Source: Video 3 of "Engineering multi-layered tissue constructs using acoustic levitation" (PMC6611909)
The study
The authors want to build a model of the airway wall from human bronchial epithelial cells (line 16HBE14o-, called 16HBE) and human lung fibroblasts (line MRC5). They compare ways of adding the epithelial cells to the fibroblasts: as single cells, or as sheets first assembled in an acoustic levitation device.

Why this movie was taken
It is the control without levitation. MRC5 fibroblasts expressing DsRed were grown to a confluent layer, then a suspension of single 16HBE cells was added on top. The co-culture was followed by time-lapse microscopy for 72 h. The caption gives red for the fibroblasts, but the frames seen are greyscale transmitted-light images, so no fluorescent marker separates the two cell types. There is one panel with black side bars, and no clock or scale bar is visible. The frame interval and scale are not given.

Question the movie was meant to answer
How do single epithelial cells and the fibroblast layer behave, and how are the cells arranged over time?

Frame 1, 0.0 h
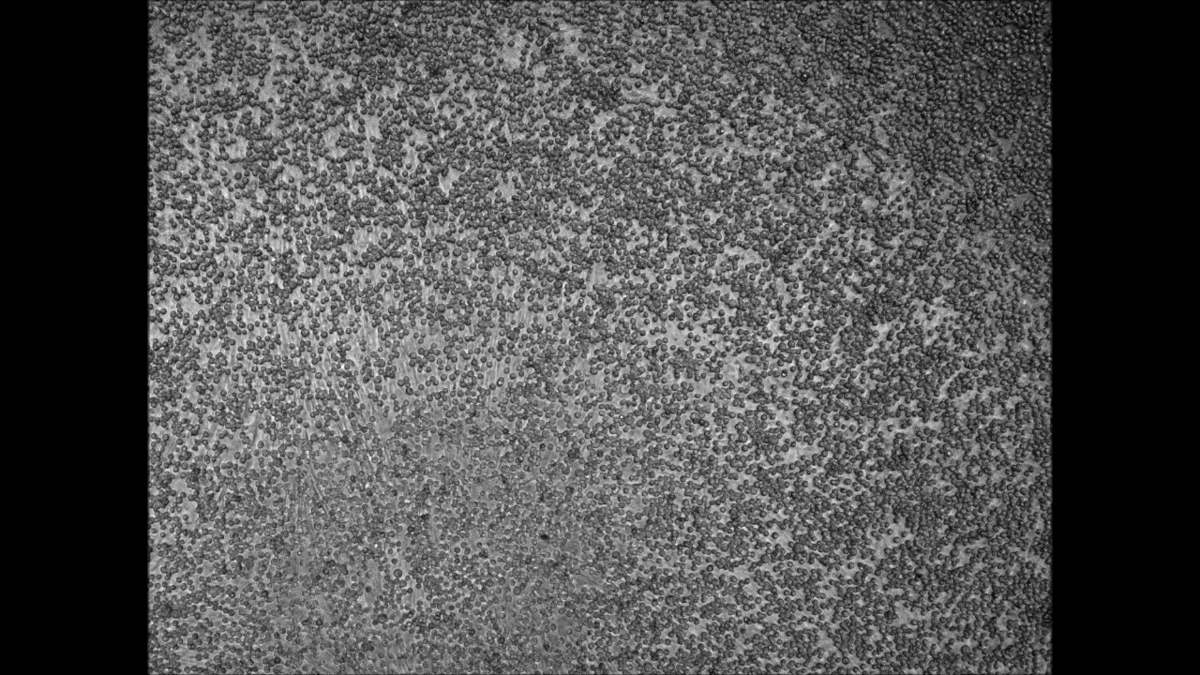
Two partners of the airway wall have just been brought together: a confluent sheet of MRC5 lung fibroblasts and, resting on it, a suspension of single 16HBE bronchial epithelial cells. In the airway, epithelial cells form a sheet joined by E-cadherin and tight junctions, anchored through integrins to a basement membrane, with matrix-secreting fibroblasts beneath. Here the epithelial cells arrive without neighbours or a basement membrane, so they must adhere to fibroblasts and the matrix these have laid down, find one another and build junctions. Fibroblasts are contractile and motile, so the substrate may itself be reorganised. The control asks whether an ordered two-layer tissue emerges without pre-assembly.

At this moment the epithelial cells, identified by shape because no marker separates the types, are still round and strongly refractile, as expected of cells with rounded cortices that have not yet spread. Most sit singly or in short chains and small clumps; such contacts may be mere settling rather than adhesion. They are seeded unevenly, nearly continuous in one region and sparse elsewhere, which could bias where epithelial islands form. In the gaps, fibroblasts appear as elongated, locally parallel streaks, consistent with the aligned, intact layer expected at confluence.

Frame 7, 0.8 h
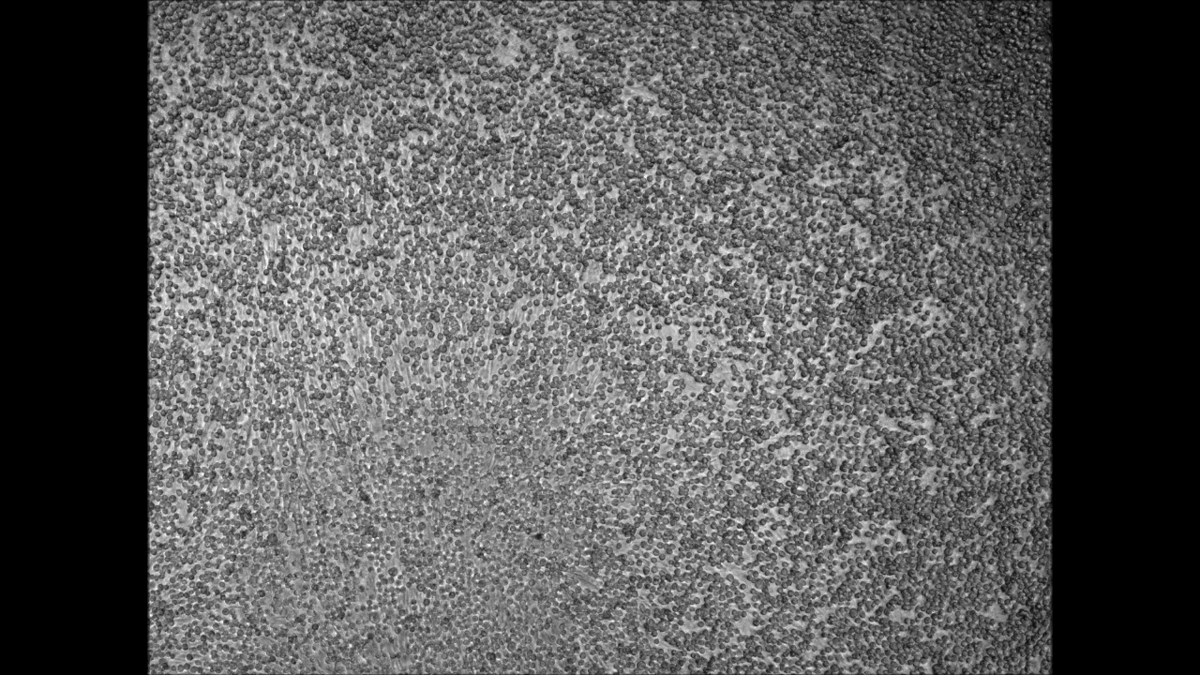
The epithelial cells are still settling onto the fibroblasts and have not visibly spread on them. Nearly all remain round, and many of the fibroblast-exposing gaps change shape, shrink or become dotted with cells. Most of the displacement, about one cell diameter, is shared by the cells and the fibroblast texture in the gaps, so it is a shift of the whole field and not cell migration. What remains is local reshuffling. Without polarised shapes or visible protrusions, this looks more like passive rolling, drift in the medium and late sedimentation than crawling, although early active movement cannot be excluded.

At this stage integrins are probably making their first bonds with fibroblast-deposited matrix, and cadherins may be engaging where cells touch. Spreading would also need actin-driven protrusion and reinforced adhesions. The chains and clumps show no smooth, compacted outline that would indicate mature junctions. The fibroblast streaks between them keep their alignment, with no sign of layer contraction.

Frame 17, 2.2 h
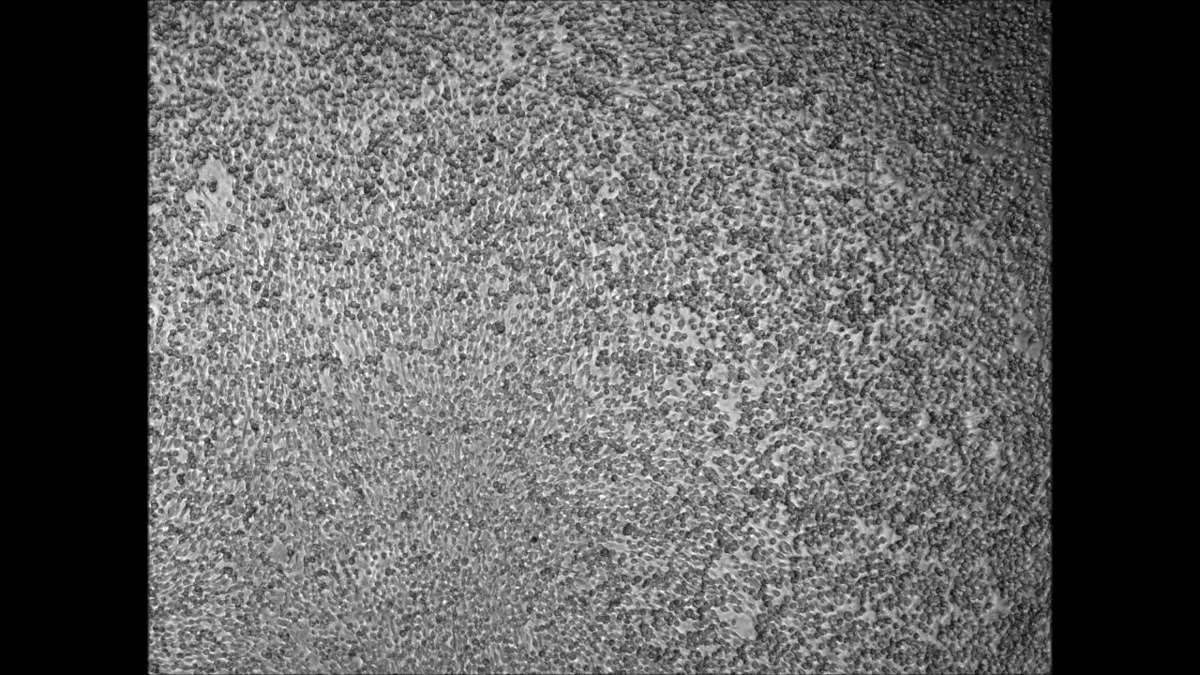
The epithelial cells are passing from resting on the fibroblasts to adhering to them, and some have probably begun to spread. In the less crowded areas, many of the dark, round bodies become paler and lower in contrast, some with drawn-out outlines. That is expected when integrin bonds let actin protrusions flatten a rounded cell, but without a marker some of these shapes could be fibroblasts showing between or over the epithelial cells. The change is gradual and patchy: where seeding is densest, the cells stay round, probably because neighbours and stacking limit their access to matrix.

Several landmarks now persist, including a dense clump and a bare patch that opens early and remains, so attachment is firmer than during settling. Clumped cells remain individually distinct, without the smooth borders of a compacted epithelium. Fibroblast streaks also become clearer and locally curved between the cells, which may reflect fibroblast movement or merely greater exposure; the layer shows no wholesale contraction.

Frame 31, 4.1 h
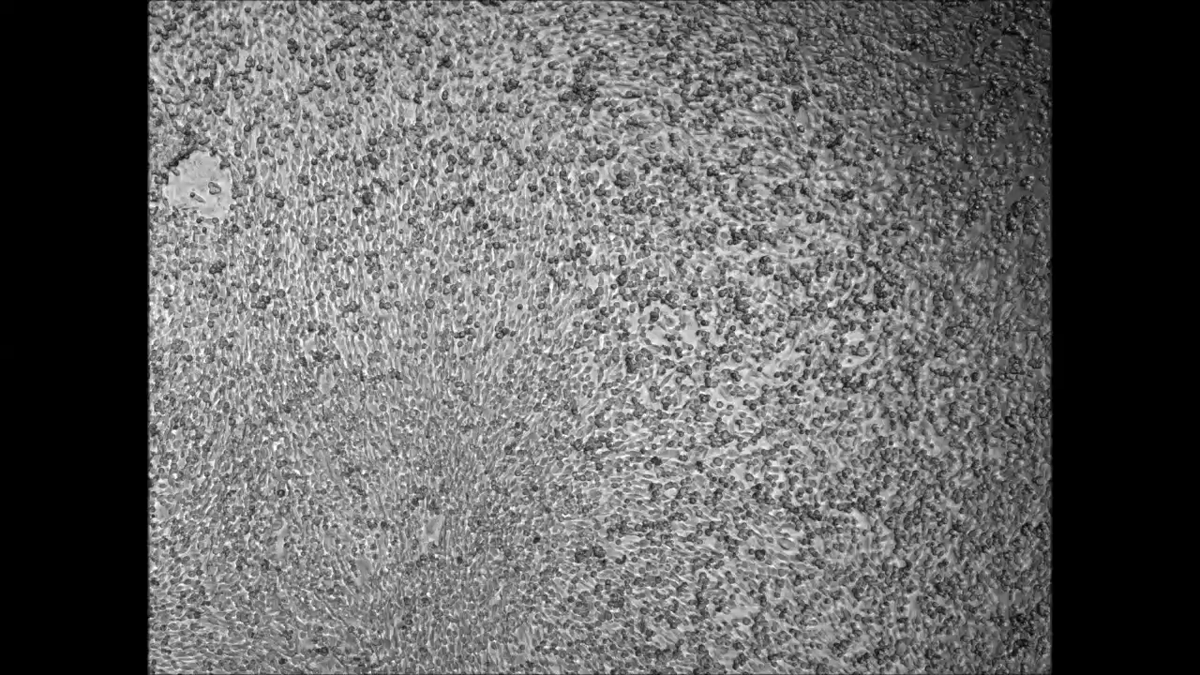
Two processes now overlap: epithelial cells continue to spread, and tension is probably reshaping the layer beneath them. About a quarter of the dark, round cells have gone since 2.2 h from the densest region and from the area around the bare patch, while their number barely changes elsewhere. Pale, elongated profiles fill the space. This fits flattening as integrin adhesions mature, although some profiles may be exposed fibroblasts and some loose cells may have been lost. The remaining round cells sit increasingly in small, still lumpy clumps, consistent with cadherin-mediated cohesion but not proof of it.

The persistent bare patch widens and rounds mostly by 2.9 h, then changes more slowly, with cells heaped along part of its rim and a few stranded inside. Faint streaks still cross it at 2.2 h, but its floor is smooth by 2.9 h, so the hole may pass through the fibroblast layer as well. A second smooth gap opens in the crowded region, whereas other small gaps shrink or fill. Rounded holes suggest actomyosin-driven retraction of a cohesive, tense sheet, so the layer may be starting to contract locally. Local cell detachment remains an alternative.

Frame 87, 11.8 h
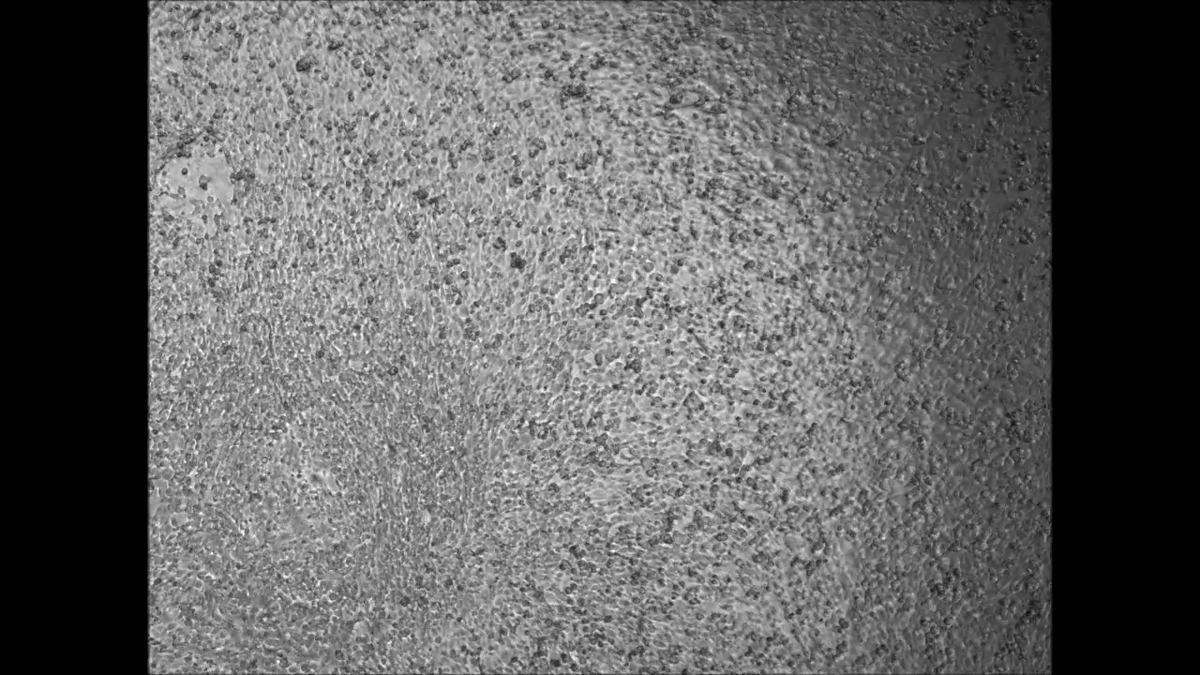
The epithelial cells are moving from scattered attachment towards near-continuous coverage of the fibroblasts. Dark, round cells fall by more than a third, and pale, close-packed profiles replace them, as expected when integrin adhesion and actin protrusion flatten cells into free space. The fall is not smooth: over half of it comes at a break in the recording between 5.2 and 5.9 h, when contrast also drops. Medium change, handling or an optical change could therefore account for much of it, alongside spreading. Remaining round cells are probably stacked, unattached, dying or dividing. One compact dark clump has stayed in place since seeding, and a few others appear from about 9 h, perhaps cohesive aggregates or dead cells. Smooth-edged epithelial islands are still not evident.

The gap in the crowded region largely fills. The bare patch stops enlarging at about thirty round-cell areas, its rim becoming irregular by 11.8 h as cells probably encroach. This weakens my earlier suggestion of progressive contraction. Elsewhere, profiles become arranged concentrically around a paler centre, clearest at about 8–12 h. Aligned fibroblasts can form swirls, but this one lies in a zone that has looked low in contrast since seeding, so uneven illumination may strengthen the pattern.

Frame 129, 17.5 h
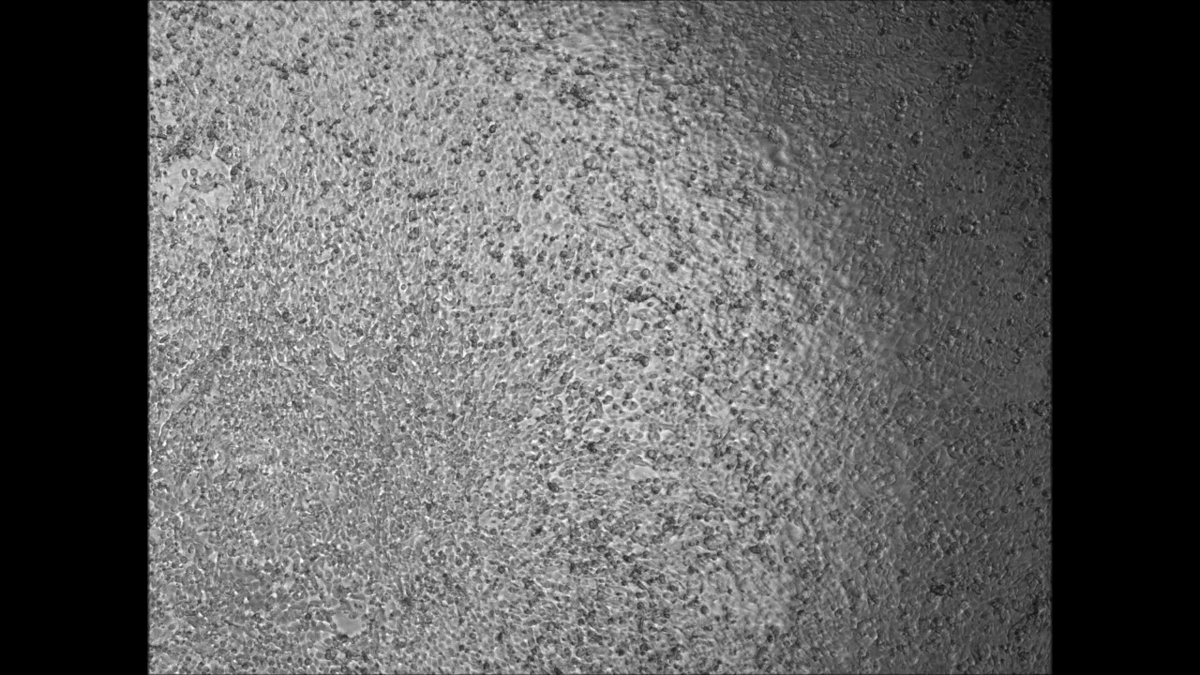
The co-culture has shifted from rapid spreading to slow rearrangement within a nearly continuous cell layer. The population of dark, round cells has stopped falling, so attachment has stalled for those that remain; some may be stacked or dying, or rounded for mitosis. In the central region, more cells show close-packed, bright-edged, rounded-polygonal outlines, the cobblestone shape expected when epithelial cells press together and cadherin junctions take load. Junctions themselves are not visible, and crowding alone could give this shape.

A short chain of dark cells gathers in this region by about 13.7–14.6 h and then stays put, while other small groups disperse, so loose cells are still being recruited or exchanged. The bare patch shrinks to about a quarter of its greatest area and becomes more ragged, supporting encroachment by migrating cells over continued retraction. The pale centre of the swirl shifts by a few cell diameters and is lost by 17.5 h, probably as cells move in, although part of this pattern may be optical. Cells show no sustained directional movement over most of the field, and no separate, smooth-edged epithelial sheet has emerged.

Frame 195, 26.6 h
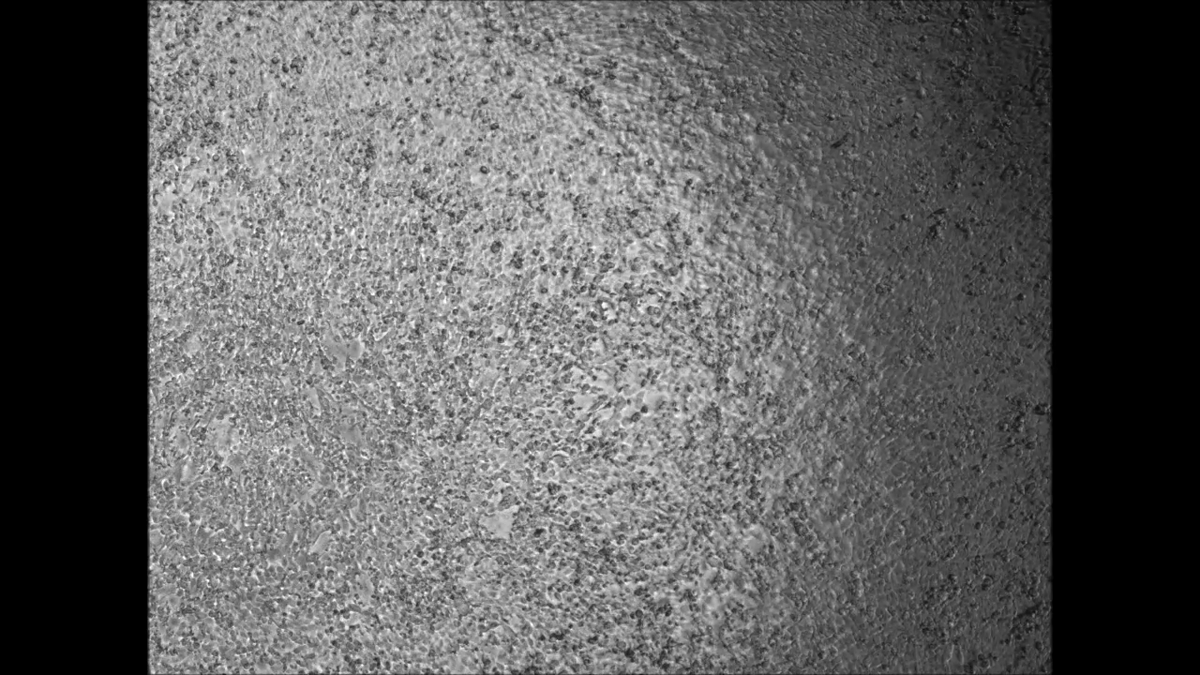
The cell layer keeps remodelling rather than settling into a stable epithelium: old openings close while new ones form. Cells bridge the long-lived bare patch and divide it into pockets. These reopen to about half of the patch's greatest area near 22 h before they are largely covered by 26.6 h, so encroachment wins there only after a reversal. Meanwhile, small pale areas open in the central region by about 19 h, are clearest around 22–25 h, and are partly filled by 26.6 h. Another nearby is faint at 19 h, distinct by 22 h and persists.

The central openings appear where cells begin to move together, at about 0.2 cell diameters per hour, while cells over most of the field do not. Streaming neighbours probably stretch the layer faster than others can fill the space; in other epithelia, collective flow can open lasting holes (PMC13469578). Some pale areas may instead be very flat cells. Spindle-shaped profiles beside the openings could be fibroblasts, but the types cannot be separated here.

The central chain of dark cells, which I described as staying put, loosens and is no longer distinct by 26.6 h, so it was not a stable aggregate. Many round cells remain.

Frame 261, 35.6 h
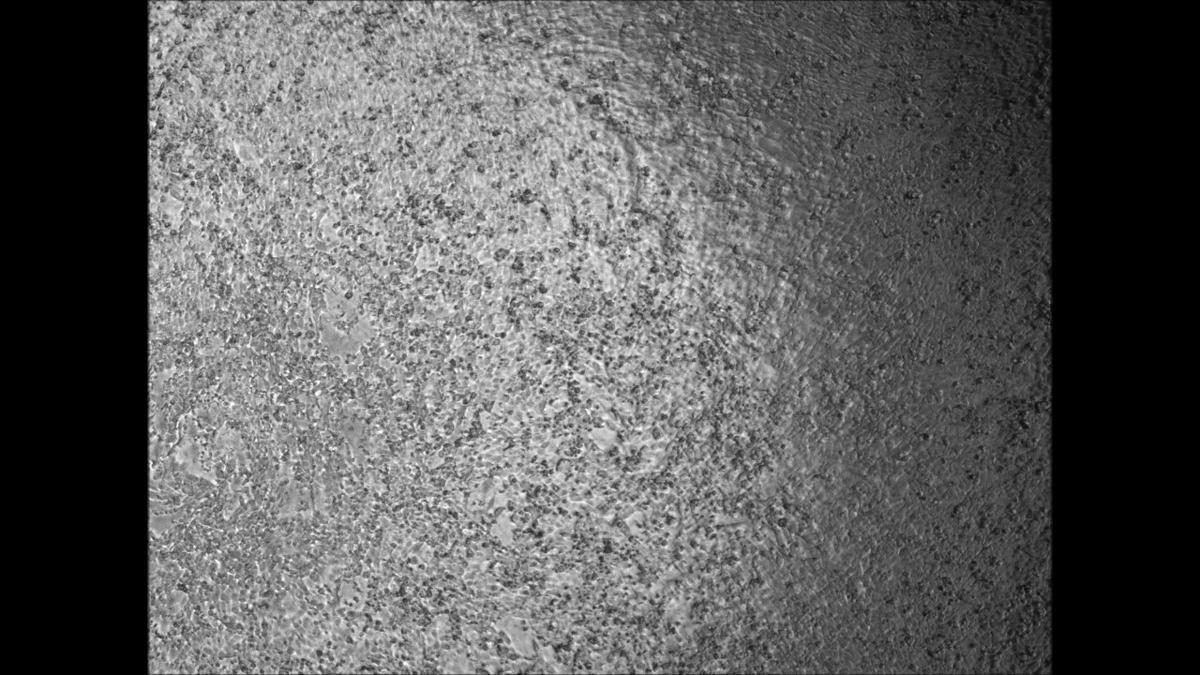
The cell layer is beginning to flow, as groups of neighbouring cells move in the same direction for hours. In the centre and at the old swirl, speeds reach roughly 0.3 cell diameters per hour, while cells beyond these areas hardly move. The central openings enlarge and partly merge by about 31–32.6 h, then shift and partly fill by 35.6 h, so they are carried and reshaped along with the cells. The nearby long-lived opening narrows but persists. Where the swirl lay, an opening gains a curved, bright rim at about 30–32 h, as if a layer were pulling back or lifting, and the rim persists in altered form to 35.6 h. Dark, round cells collect into patches and short bands, which could reflect cohesion, crowding or transport by moving cells beneath.

Along the shaded boundary, curved streaks sharpen, and a narrow furrow is distinct by 34.1–35.6 h. Aligned fibroblasts pulling through actomyosin and shared matrix could bundle or buckle the layer like this, but the boundary is also where oblique shading exaggerates relief. This revives local contraction as a possibility; no wholesale retraction is visible. Cobblestone patches remain, but no continuous, smooth-edged epithelium has emerged.

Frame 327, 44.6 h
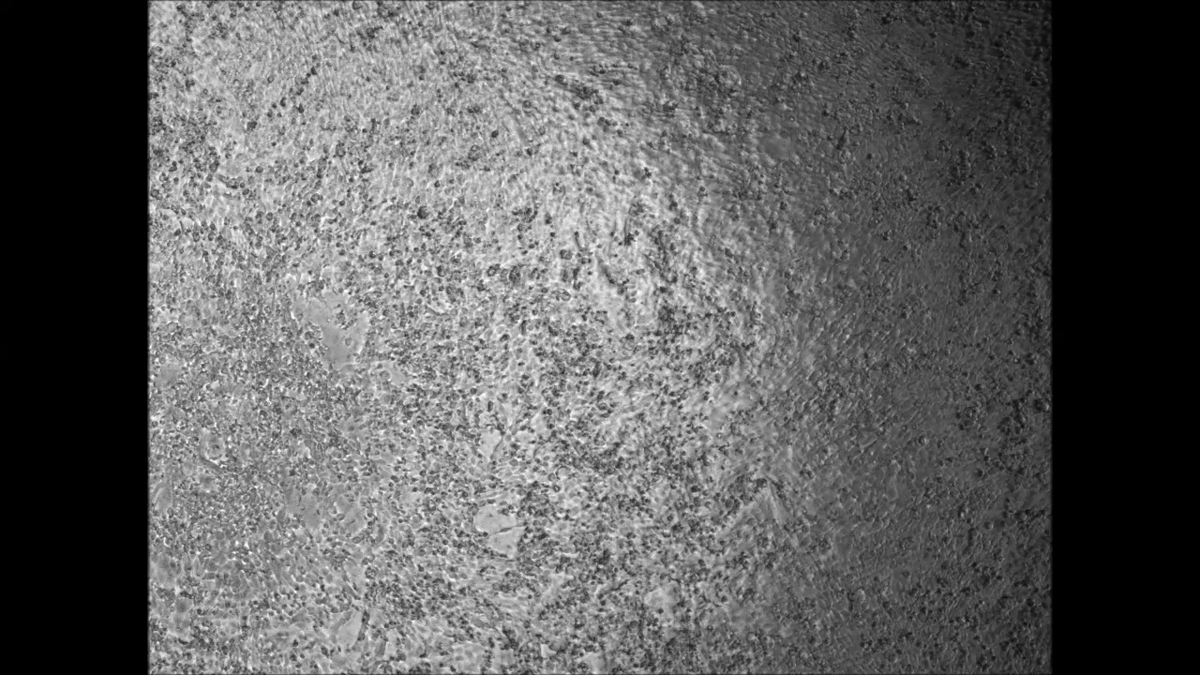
The co-culture keeps rearranging by local pulling, streaming and refilling, without the layer retracting as a whole. Smooth, flat openings now cover about three times the area they did at 17.5 h. The central opening left from the earlier merging is still distinct at 41.6 h but is filled by 43–44.6 h, and the bright-rimmed one at the old swirl closes too, probably as neighbours crawl or spread in. The long-lived opening below the centre instead persists, split by bridging cells, and becomes wider and rounder by 44.6 h, as expected if tension in the surrounding cells exceeds their drive to invade. Another widens near the lower margin of the old swirl region.

The furrow fades by about 38 h, so that deformation was reversible or moved on. Further along the shaded boundary, spindle-like streaks fan out from a compact dark clump by 38–41 h, and by 43–44.6 h they sharpen into a V-shaped ridge with the clump at its apex. Fibroblasts or matrix pulling on one anchored aggregate could produce this, which would make the clump a local focus of stress. Dark cells also spread into a broad, mottled central band beside paler cobblestone patches. This could be partial sorting by cohesion, but transport, stacking or dying cells could look alike.

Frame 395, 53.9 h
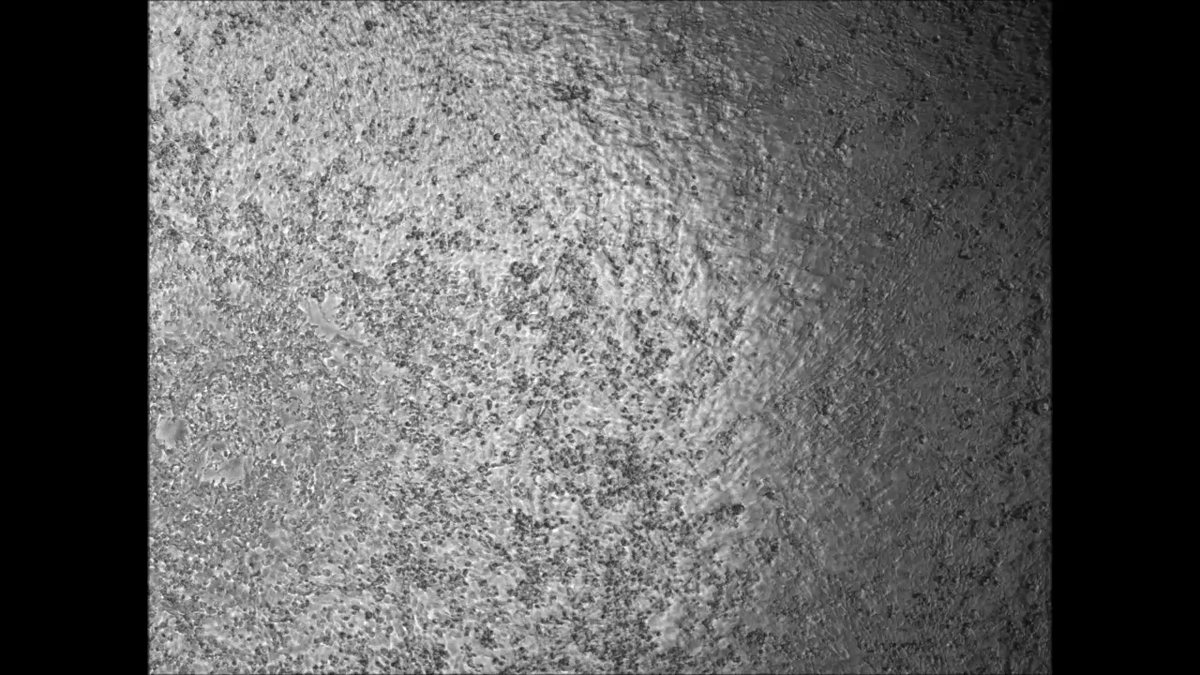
Collective flow now dominates, and cells close most of the larger openings faster than new ones form. Streams of neighbouring cells, moving at up to about half a cell diameter per hour on average, cover roughly a third of the field and run through the centre and the region beside it. The long-lived opening below the centre, which I read as tension outweighing invasion, shrinks into two parts by 47.6 h, narrows to a slit by 49.3–50.8 h and is gone by 52.4 h, about thirty hours after it appeared. Closure through a split and a slit fits cells bridging and being carried in from the sides better than an even actomyosin purse-string. The large opening near the lower margin also narrows, although small bright-edged ones appear in the old swirl region from about 49–51 h.

The V-shaped ridge fades by about 50 h, but the dark clump at its apex stays and draws out into a short, dark band, so the anchor outlasts the strain pattern. Oblique relief persists along the shaded boundary, where the lighting exaggerates it. The broad dark band breaks into denser patches. Cohesion could gather cells this way, but streaming, stacking or death remain possible. Coverage is improving without a clearly ordered epithelium.

